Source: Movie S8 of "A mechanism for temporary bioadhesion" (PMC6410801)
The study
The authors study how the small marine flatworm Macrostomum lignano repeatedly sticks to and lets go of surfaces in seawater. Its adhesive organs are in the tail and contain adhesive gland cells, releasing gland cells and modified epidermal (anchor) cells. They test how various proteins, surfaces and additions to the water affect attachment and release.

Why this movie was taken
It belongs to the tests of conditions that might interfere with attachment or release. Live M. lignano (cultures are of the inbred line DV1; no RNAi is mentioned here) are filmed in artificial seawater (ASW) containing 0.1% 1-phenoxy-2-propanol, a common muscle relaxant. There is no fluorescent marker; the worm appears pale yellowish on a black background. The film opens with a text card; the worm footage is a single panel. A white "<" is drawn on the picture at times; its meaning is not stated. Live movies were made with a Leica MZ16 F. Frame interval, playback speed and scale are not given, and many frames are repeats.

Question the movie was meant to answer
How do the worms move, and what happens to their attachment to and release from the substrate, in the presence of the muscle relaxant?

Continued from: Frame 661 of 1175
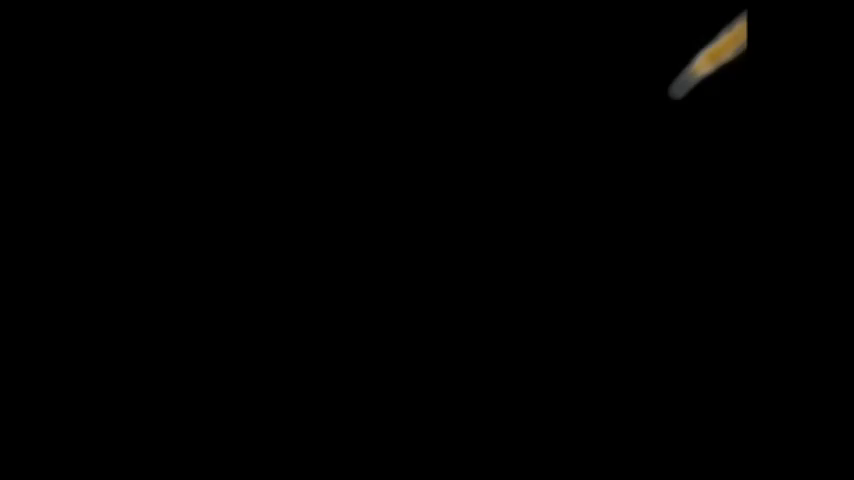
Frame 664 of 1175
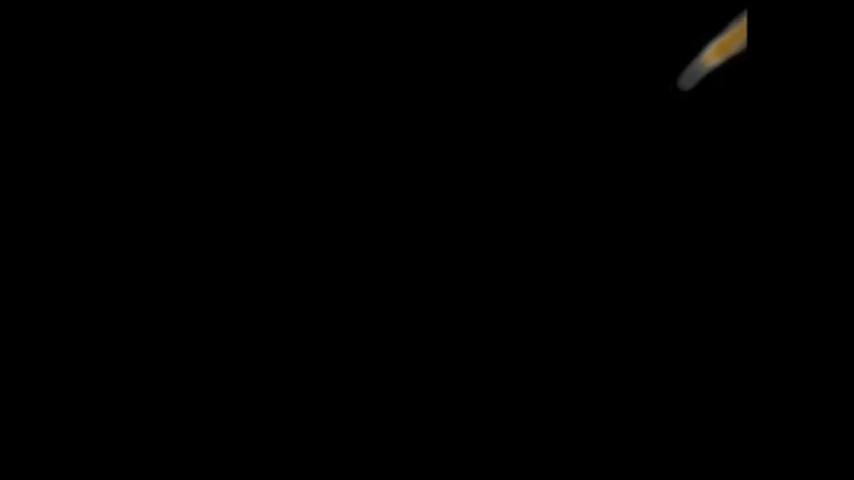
The freed worm keeps gliding head-first with its tail plate unattached. The tail tip moves forward by a similar small step in each sampled frame, along the line of the body, and the rear end of the gut advances with it. The gut-free tail therefore neither stretches, as it might if the plate had caught on the substrate, nor shortens, as it might if tail muscles were pulling it in. That gives a local check on the part of the body that matters most for adhesion, and it again fits ciliary thrust carrying a slack animal, though contractions of a few muscle fibres would be too small to see.

The worm dims because the clip is fading out. The second episode thus ends with the worm still moving after release and no sign of re-attachment, so whether the relaxed tail plate can stick again remains untested.

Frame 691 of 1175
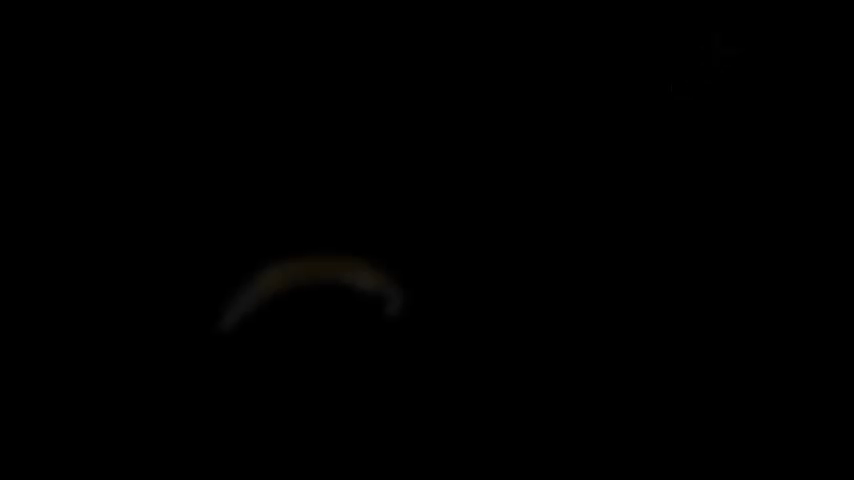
A third clip opens on a worm bent into a long arc, much like the free animals of the first clip, but with one end hooked sharply. The whitish patch, possibly reproductive tissue or an egg, lies near the hooked end, as it lay near the tail in the second clip, so the hook is probably the tail and the longer pale stretch beyond the gut the head.

A bend confined to the tail could form if the plate were stuck and ciliary push folded the slack tissue in front of it, as the first tethered worm seemed to flex there. Residual muscle tension in the tail could do the same, so one posture shows neither attachment nor complete relaxation. The test is whether the hooked tip stays put while the head moves, and whether the hook then opens on release.

The previous worm was still edging forward, tail unattached, as its clip faded; its disappearance is a cut.

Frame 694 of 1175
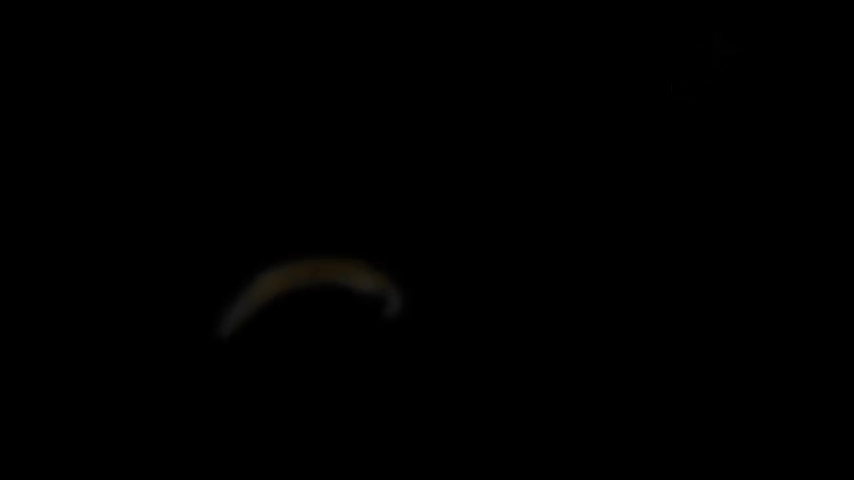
The worm begins to swing about its hooked tail. Its head end shifts by a few per cent of a body length toward the inside of the arc, a turn of about 2°, while the hook stays in place within the blur of the brightening fade-in. The slightly clearer pale tip at the presumed head is partly tissue becoming visible, but the front of the body itself has also moved.

A head that moves while the tail does not is the first hint of anchorage in this third episode, with cilia probably supplying the push. So short a stretch in poor light cannot make it firm, since the turn could equally be the start of free circling.

The hook neither tightens nor opens noticeably, as a quick twitch of tail muscle might have made it do. That is compatible with a passive fold in front of a stuck tail plate, but also with steady residual muscle tone.

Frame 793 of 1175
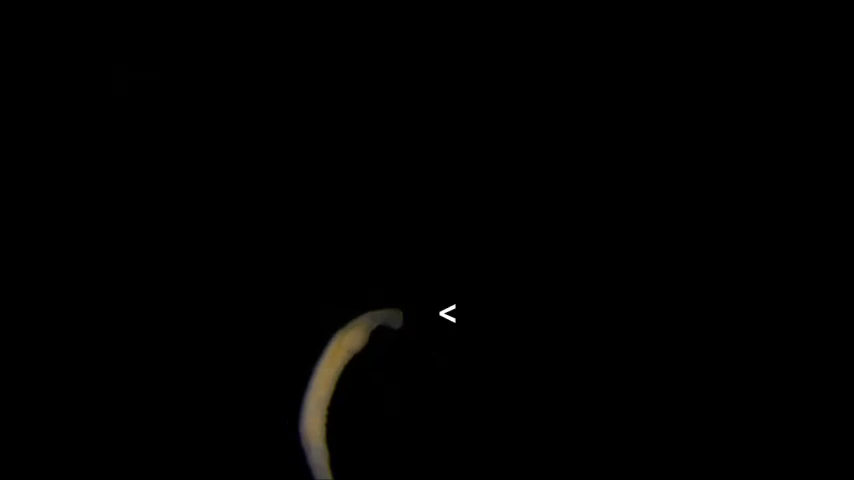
The relaxed worm is anchored by its tail plate, so the third clip now has the attachment evidence it lacked. The tail tip stays at one spot beside the "<" while the head swings steadily through roughly 50° before leaving the field, and the body carries on to nearly 60°, which confirms the tail–head orientation I guessed.

The body keeps most of its arc, opening only slightly. In a curved, tethered worm, the cilia of the front half push at an angle to the line from head to tail plate, probably producing the torque that turns the animal about its anchor. The head sweeps the way it points, as expected if cilia rather than a current drive it.

The hook partly opens and the plate's blunt edge turns with the body while its position holds. This fits slack tail tissue twisting on its adhesive bonds, although residual tail-muscle activity could contribute. Release has not happened, and the head's disappearance is not shortening.

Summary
*Macrostomum lignano* anchors by adhesive secretions from its tail plate, swims with cilia, and bends and shortens with body-wall muscle. In relaxant, the worms keep slender, little-changing postures but still move, probably by cilia. In the first clip (frames 85–385), free animals circle in opposite directions with fixed arcs. One tethered worm swings about its tail until it comes free at about frames 349–357. A second worm, pivoting slightly about its tail by frame 535, departs at about 557 and glides on until its clip fades. A third worm swings about its tail from about 691, through roughly 140°, lets go at about 950, swims around its curve, and sticks again at a new spot by about 1000. It swings about 65–70° there, releases again at about 1120, and is circling freely, unattached, at the end (1175). From other work, Mlig-ap2 binds the surface, Mlig-ap1 links it to the anchor cell, and releasing-gland secretion is thought to loosen Mlig-ap1 from that cell (PMC8621496, PMC9229212); no secretion is visible here.

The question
The movie answers the behavioural question clearly, but the mechanism only partly. Relaxed worms swim with little active bending. Three hold on by the tail while the body swings, and all three let go, one of them twice, without visible strong shortening or peeling beforehand. One also re-attaches under the drug (about 1000–1120), so adhesion itself survives the relaxant. Strong body-wall contraction therefore seems unnecessary for either step. The companion movies give the reverse case: in MgCl2 (S7) or arginine plus lysine (S9) attached worms bend and shorten vigorously, yet are labelled unable to release, so muscle activity alone does not free them either. Small tail-plate contractions, or bond failure under ciliary pull, cannot be excluded. This movie has no untreated worms, and the unknown frame interval prevents measuring release speed.

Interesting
1. Free worms keep a fixed arc and circle. The arc could be passive resting shape or sustained muscle tone; ciliary drive is likely, the arc's cause uncertain. Compare several relaxants and muscle-specific calcium imaging, and track worms after blocking ciliary motility.

2. The second and third worms become about 5–10% shorter from end to end as they come free (about 557, 950 and 1120); the first shortens about 4%. In the third worm the tail hook straightens before the first release and re-forms after it. The tail may be stretched by ciliary pull and recoil, or tail muscle may act. I am fairly sure of the change, unsure of the cause. Measure tail length in worms with cilia blocked.

3. The third worm's plate turns with the body while staying in place (691–949). Either tissue twists on intact bonds, or organs detach and re-stick in turn; movie S6 is captioned as showing sequential use of the organs. Image the contact at high magnification through glass, then stain the footprints left behind.

4. A neighbour pressed into the first worm just in front of its plate and crossed it without dislodging it (about 217–325); release came later with no obvious trigger. Release may be internally controlled, or the relaxant may blunt touch responses. This is one event, so confidence is low. Touch tails with a calibrated probe, with and without relaxant.

